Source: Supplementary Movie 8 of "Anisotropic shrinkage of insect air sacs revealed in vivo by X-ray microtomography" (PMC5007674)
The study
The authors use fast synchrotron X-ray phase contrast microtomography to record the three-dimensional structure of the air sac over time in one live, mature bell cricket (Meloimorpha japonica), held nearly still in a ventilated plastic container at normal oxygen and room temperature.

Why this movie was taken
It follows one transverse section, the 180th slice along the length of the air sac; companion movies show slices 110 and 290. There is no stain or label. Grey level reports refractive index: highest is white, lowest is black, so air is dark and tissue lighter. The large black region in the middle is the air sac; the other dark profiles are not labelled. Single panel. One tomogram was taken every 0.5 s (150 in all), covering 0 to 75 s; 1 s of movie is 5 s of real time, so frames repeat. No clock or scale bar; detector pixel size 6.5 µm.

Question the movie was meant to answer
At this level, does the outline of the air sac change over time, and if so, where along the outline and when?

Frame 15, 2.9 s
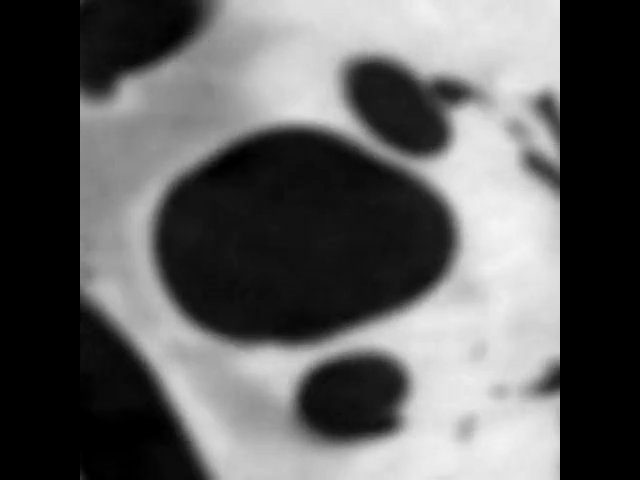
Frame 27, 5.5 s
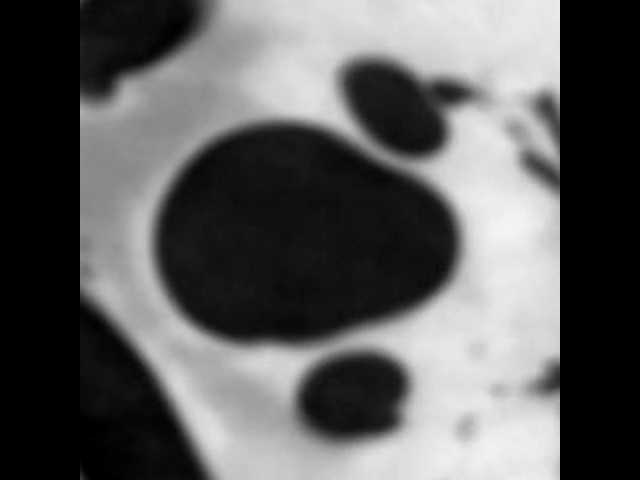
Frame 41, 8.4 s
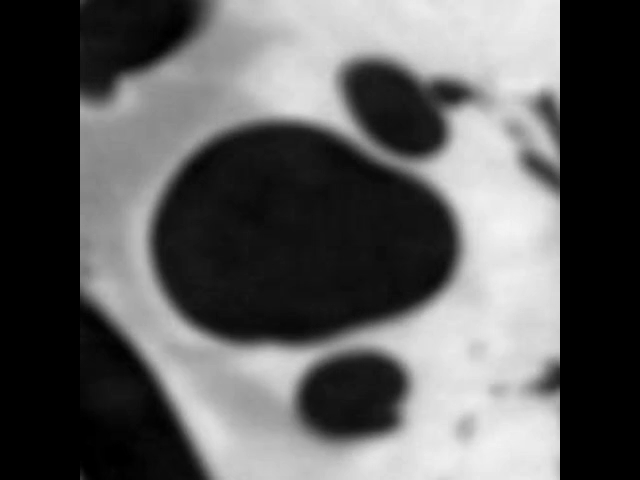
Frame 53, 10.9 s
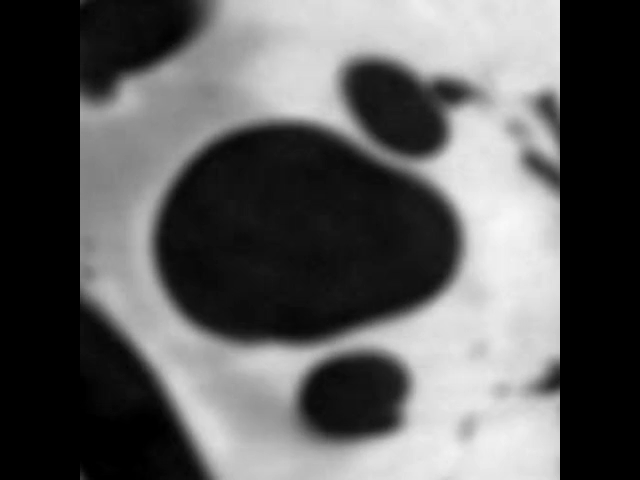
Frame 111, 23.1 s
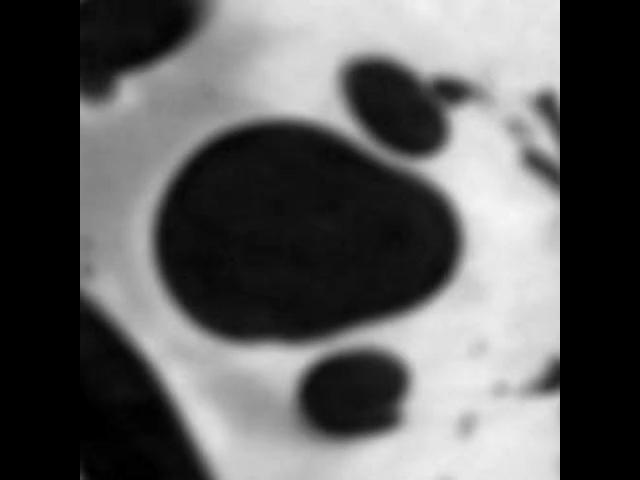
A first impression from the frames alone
The sac yields at one fixed patch of wall in all seven squeezes, while most of the outline stays put. Seen: at 2.9, 36.3 and 47.1 s the same stretch of wall goes from a bulge to a nearly straight slope, and the kymograph shows seven brief inward steps there. The wall opposite hardly moves and the nearby tissue does not slide with it. Known: air sacs are usually described as bellows emptied by a general rise in haemolymph pressure. Inference: the sac behaves here like a stiff vessel with one soft panel. The panel may be set by its backing (soft fat body or haemolymph against firm muscle), by thinner cuticle, or by an organ or muscle pressing there. A fixed deformation site would change how air-sac ventilation is modelled.

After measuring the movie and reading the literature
A repeated squeeze sequence, not one soft panel
In one cricket, an air-filled sac dents at the same place in all seven recorded pulses, but that dent comes about half a second after other parts of the sac and a neighbouring air tube have moved, and the opposite wall also caves in, so the movie does not show one soft patch in a stiff sac.

First, what is missing. A claim about a soft panel needs 3D wall tracking, wall thickness, and pressure or muscle records. None can be had from these files, and everything here is one animal in one recording.

The first reader saw something real. The movie holds 150 tomograms at half-second spacing. In seven of seven brief pulses the deepest inward step at slice 180 is in the same upper-left stretch, 130-140 degrees round the outline, 10.5-15 pixels against a quiet scatter of about 1.2.

The rest of the description does not hold. The opposite, lower-right wall dents 5-7 pixels in seven of seven and loses 0.56-0.93 as much area. The wall facing the upper-right air trunk bulges outward in seven of seven. In three of seven the left wall dents afterwards. Only the lower left and bottom stay quiet, as the authors' caption says. The neighbouring trunk loses 7-8% of its profile in every pulse and is displaced away from the sac.

There is an order. The trunk's squeeze precedes the upper-left dent in seven of seven pulses by 0.39-0.70 s (25% onset), and the lower-right wall follows at about 0.75 s. With whole tomograms it was six of seven and one tie. I first took this as opposite to the paper's idea that the sac drives trachea 1. That does not stand: the sac wall facing the trunk bulges at the same moment, and the slice 110 wall moves with the trunk or slightly before. Which pushes which is unknown.

The other slices weigh against one panel. At slice 110 the upper-left wall bulges outward in the pulses (10-20 pixels above trend, six of six testable), though the upper-left/left wall moves inward most in the slow cycle. At slice 290 the lower-left wall bulges in seven of seven and then dents in three. I infer that yielding is set mainly by where and when force acts. A soft patch at slice 180 alone is not excluded, nor is some sliding through the slice.

The paper already reports transverse anisotropy and the pulse period (Figs 2-4). The repeated angle and the order of movements are modest additions.

One larger question remains untested. The sac is single, central and blind in front, with a faint rim that two trunks in the same grey tissue largely lack. It could be an air-filled foregut; insect foreguts contract and can hold air. The rim is weak and no wall thickening was found, so I give this about 35%.

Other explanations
1. One soft panel under general pressure (about 12%). For: same angle in 7 of 7, against greyer tissue. Against: opposite wall dents in 7 of 7; sectors bulge in 7 of 7; yielding walls differ between slices. Not excluded for slice 180 alone, because no wall property was measured.

2. Out-of-plane sliding of a differently shaped section as main cause (about 15%). For: only 2D slices measured, and the order across slices could be a bulge passing along the sac. Against: lower trunk changes by only about 2%; Fig. 3 shows volume loss in slices 150-210. The reader's refuting test, 3D tracking, could not be run.

3. Motion or reconstruction artefact (about 3%). Alternation of about 1 px between half-turn scans is present, but dents are 8-15 px, repeat in place and last 1-3 tomograms.

4. The paper's idea that this part of the sac drives trachea 1. Not contradicted: the patch is later than the trunk in 7 of 7, but the sac wall facing the trunk bulges toward it at the same moment, so the sac may push the trunk. Equally, both may be moved by a third structure. Cannot tell. That this trunk is 'trachea 1' is inferred from matching dips in Fig. 2b.

5. Intrinsic contraction of an air-filled foregut: compatible with the best explanation; see novel_case.

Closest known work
Nearest: PMC5007674 (source, opened): same data, transverse and longitudinal anisotropy, pulse period. Left as new: repeated angle in 7 of 7 and the order of movements.

PMC6465363 (opened, passages): beetle haemolymph pressure differs between body regions; suggests the foregut may act as a moving piston; no sac outline.

PMC1831761 (opened, passages): beetle X-ray movies of tracheal collapse, an air bubble moving in the oesophagus, crop squeezing; 2D projections, not cricket.

PMC3429060 (opened, passages): locust foregut contracts rhythmically and pumps air at moult; no imaging.

PMC3061581 (search abstract only): MRI of moth pupal air sacs. PMC3965381 (search abstract only): time-resolved tomography of blowfly flight motor.

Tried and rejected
Repeated frames: reduced to 150 tomograms. Scan alternation about 1 px: too small. Whole-slice drift: lower trunk changes about 2%, shifts up to about 3 px with similar quiet jitter. My earlier reading that the trunk leads the sac and so runs opposite to the paper: REJECTED by a check, since the sac bulge facing the trunk is simultaneous and the slice 110 wall is slightly earlier. My earlier figure of up to 29 px outward at slice 110 included slow refilling; detrended it is 10-20 px in 6 of 6 testable pulses. Detrended, the slice 110 inward wall step is only 1.8-2.6 px. The 130 deg patch barely follows the slow cycle (sd 1.46 px, r=-0.48). Optical flow in smooth grey tissue: uninformative. Rim thickening: no clear, consistent change. Every-other-pulse left dent: 3 of 7, absent in the seventh before the record ends, so not claimed. Literature searches match titles and abstracts only, so absence is weak evidence.

